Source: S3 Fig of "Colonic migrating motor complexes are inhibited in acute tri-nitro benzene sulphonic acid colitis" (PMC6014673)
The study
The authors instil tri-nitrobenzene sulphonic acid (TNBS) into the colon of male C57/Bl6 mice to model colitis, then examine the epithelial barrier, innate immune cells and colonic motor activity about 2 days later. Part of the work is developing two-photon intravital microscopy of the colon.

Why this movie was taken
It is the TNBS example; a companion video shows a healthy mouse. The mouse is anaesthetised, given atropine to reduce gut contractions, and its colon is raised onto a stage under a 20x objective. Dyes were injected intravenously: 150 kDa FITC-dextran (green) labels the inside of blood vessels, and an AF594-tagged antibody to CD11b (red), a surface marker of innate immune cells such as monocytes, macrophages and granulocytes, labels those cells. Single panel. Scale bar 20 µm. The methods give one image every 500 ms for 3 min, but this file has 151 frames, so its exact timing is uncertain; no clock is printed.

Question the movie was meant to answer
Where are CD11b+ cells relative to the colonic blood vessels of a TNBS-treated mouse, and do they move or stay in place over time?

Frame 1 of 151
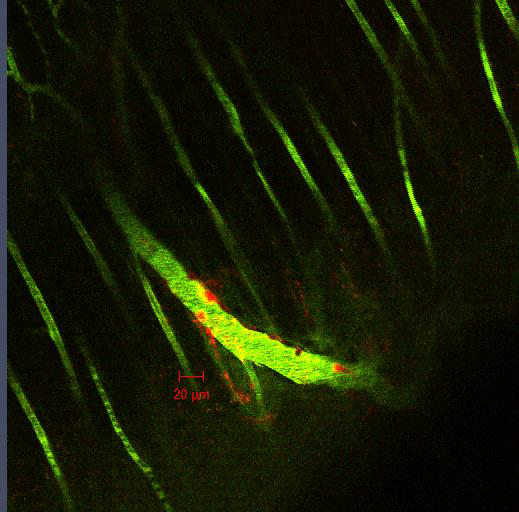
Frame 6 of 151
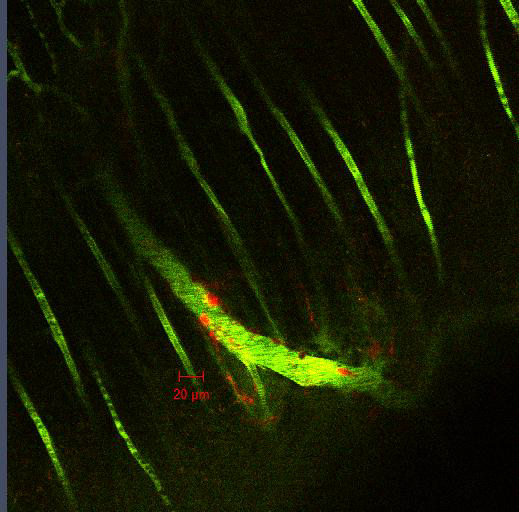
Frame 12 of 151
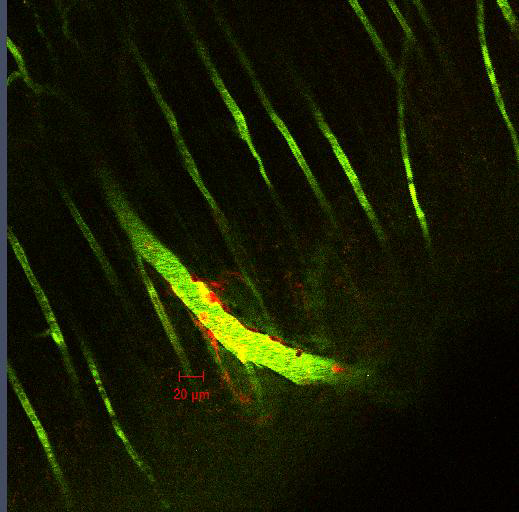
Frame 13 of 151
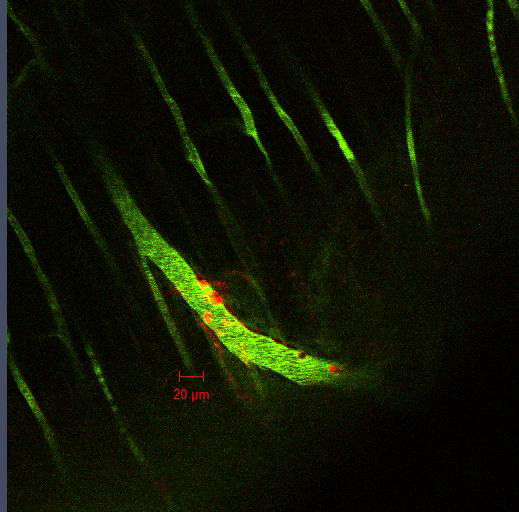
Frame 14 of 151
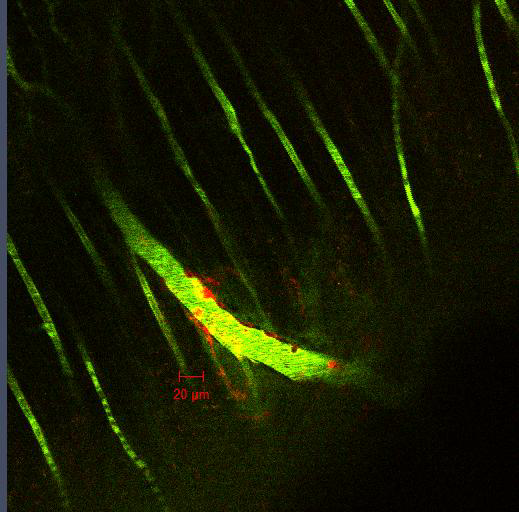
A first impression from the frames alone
The farthest cell's advance looks like one step followed by a long pause, not steady slow crawling. Seen: in my notes the gap from this cell to the dark body is about 35-36 µm through frame 48, about 32 µm in frames 49-54, and 30-31 µm from frame 70 to the end, while the fixed cells on both sides keep their spacing. Most of the shift therefore falls between frames 48 and 70, and the cell barely moves for the next 80 frames. The summary's average of 2-6 µm/min hides this. Inference: the cell may crawl in a burst and then re-anchor. Alternatively, the large wall tilt at frames 56-69 may have dragged a loosely held cell to a new resting place. Some of the shift precedes that tilt, which favours the cell's own movement, but 4-6 µm is close to what I can measure by eye in a moving plane.

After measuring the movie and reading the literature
Slow continued cell creep, not step-then-pause
In an inflamed mouse colon, one labelled immune cell at a blood vessel creeps about 6 µm along the wall while two neighbouring cells stay put, and it keeps moving after the supposed step, so the long pause is not there and a step is not proven.

The decisive tests of cause (z-stacks, flow direction, adhesion blockade) cannot be run on this file, and the frames in which the claimed step would occur, 56-67, cannot be tracked. What follows concerns one cell.

A leukocyte at an inflamed venule may sit, crawl smoothly, or crawl in starts and stops. The first reader thought the farthest CD11b+ cell made one step, mostly between frames 48 and 70, then barely moved for 80 frames.

The colon tilts and refocuses throughout. I registered frame pairs to the venule wall with the cell masked and compared positions only between views of similar depth. One of three tracked red cells moved: from frames 33-48 to 129-142 it advanced 4.8 µm, while the two others and the dark wall body shifted by 0.5 µm or less. From frames 1-10 to 116-128 it advanced 5.6 µm. Two far patches shifted by up to 1 µm in the same direction, so part of the distance may be shared tissue strain.

The pause is not supported. The cell moved another 1.1 µm from 70-75 to 101-114, and its slope after frame 70 is 2.8 µm per 100 frames (95% interval 2.1-3.5). The reader's gap to the dark body is reproduced but hides this under roughly 1 µm of noise.

The step is undecided. In all views together, drift plus an extra 1.5-2 µm around the tilt fits better than drift alone, and the 2.0-2.3 µm shift across it is robust to matching thresholds. Shallow frames 1-32 alone show no advance. But in deep views a straight line does as well: the extra step is 1.1±0.7 µm. A pure step is rejected in both tests. Active burst, passive slip and plane error cannot be separated.

The simplest reading is slow crawling, since the cell is elongated with its tail behind. That it is active and inside the lumen is inferred. Speed is about 2.4 or 5.8 µm/min depending on frame time.

The healthy movie offers no comparable cell; two clean perivascular spots stayed put. S4 uses another dye. The paper counts cells stationary for over 30 s and shows no tracks; this cell would probably be counted as stationary. Continuous and stop-start luminal crawling are well described (PMC4007766; PMC5742122), and a colon study reports largely immotile tissue neutrophils in DSS colitis (PMC9802210). What is left is one ordinary example in a new tissue, so interest is low.

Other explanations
1) Single burst then re-anchoring (the reader's reading): about 5%. For: 2.0-2.3 µm falls across 49-75; shallow frames 1-32 are flat. Against: further 1.1 µm from 70-75 to 101-114, later motion, and pure step rejected in all views and in deep views alone.
2) Slow crawl plus a small slip dragged by the tilt at 55-69 (about 1-2 µm): about 15%. For: the excess in shallow views spans the untrackable frames. Against: two fixed cells and the dark body did not slip along the axis. Cannot be separated from brief active acceleration.
3) Constant speed, the excess being leftover plane error: about 35%. For: deep views fit a straight line as well as drift plus step. Against: shallow depth-matched pairs, robust to matching thresholds, and the all-view bootstrap.
4) Whole shift a depth, registration or tissue-strain artefact: about 5-10%. For: depth moves cell and dark body together by 2-3 µm; far patches share up to 1 µm. Against: landmarks flat in matched pairs while the cell moves 4-5.6 µm.
Rivals 2 and 3 concern only the excess and overlap with the best explanation.

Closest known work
Nearest: PMC4007766 (opened): IL-1β-stimulated cremaster venules; neutrophils crawl at 10.4 µm/min, 87% continuously, the rest with immobile periods of about 7 min mean. Same: slow luminal crawling, continuous or stop-start. Differs: tissue, many cells, 30-min records. Left as new: only one example at a TNBS-colitis colonic venule.
PMC5742122 (opened): patrolling-monocyte review; about 9 µm/min in mesenteric venules; motion artefacts distort path length; velocity ideally needs >10 min; anti-CD11b M1/70 may alter kinetics.
PMC9802210 (opened, passages): intravital neutrophils in injured distal colon; in DSS colitis lamina propria cells are largely immotile. Same: inflamed mouse colon, atropine. Differs: DSS/wounding, tissue rather than vessel-wall movement.
PMC6014673 (source, opened): stationary counts only.

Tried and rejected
Raw tracking against the fixed cell: noisy. First dark-body trackers jumped to another edge feature after about frame 79-84; re-tracked in the stabilised stack. Registration without depth matching gave a false 2-3 µm dip in frames 33-48, shared by the dark body. Frames 55-69 excluded from registration. Deep-view-only step test run on re-check did not confirm the step. First S2 registration hit its limit, redone. No pixel-level injection of a synthetic cell, so sensitivity to a small step is not calibrated. Flow direction, z-stack and Mac-1/ICAM-1 blockade tests cannot be run on this file.

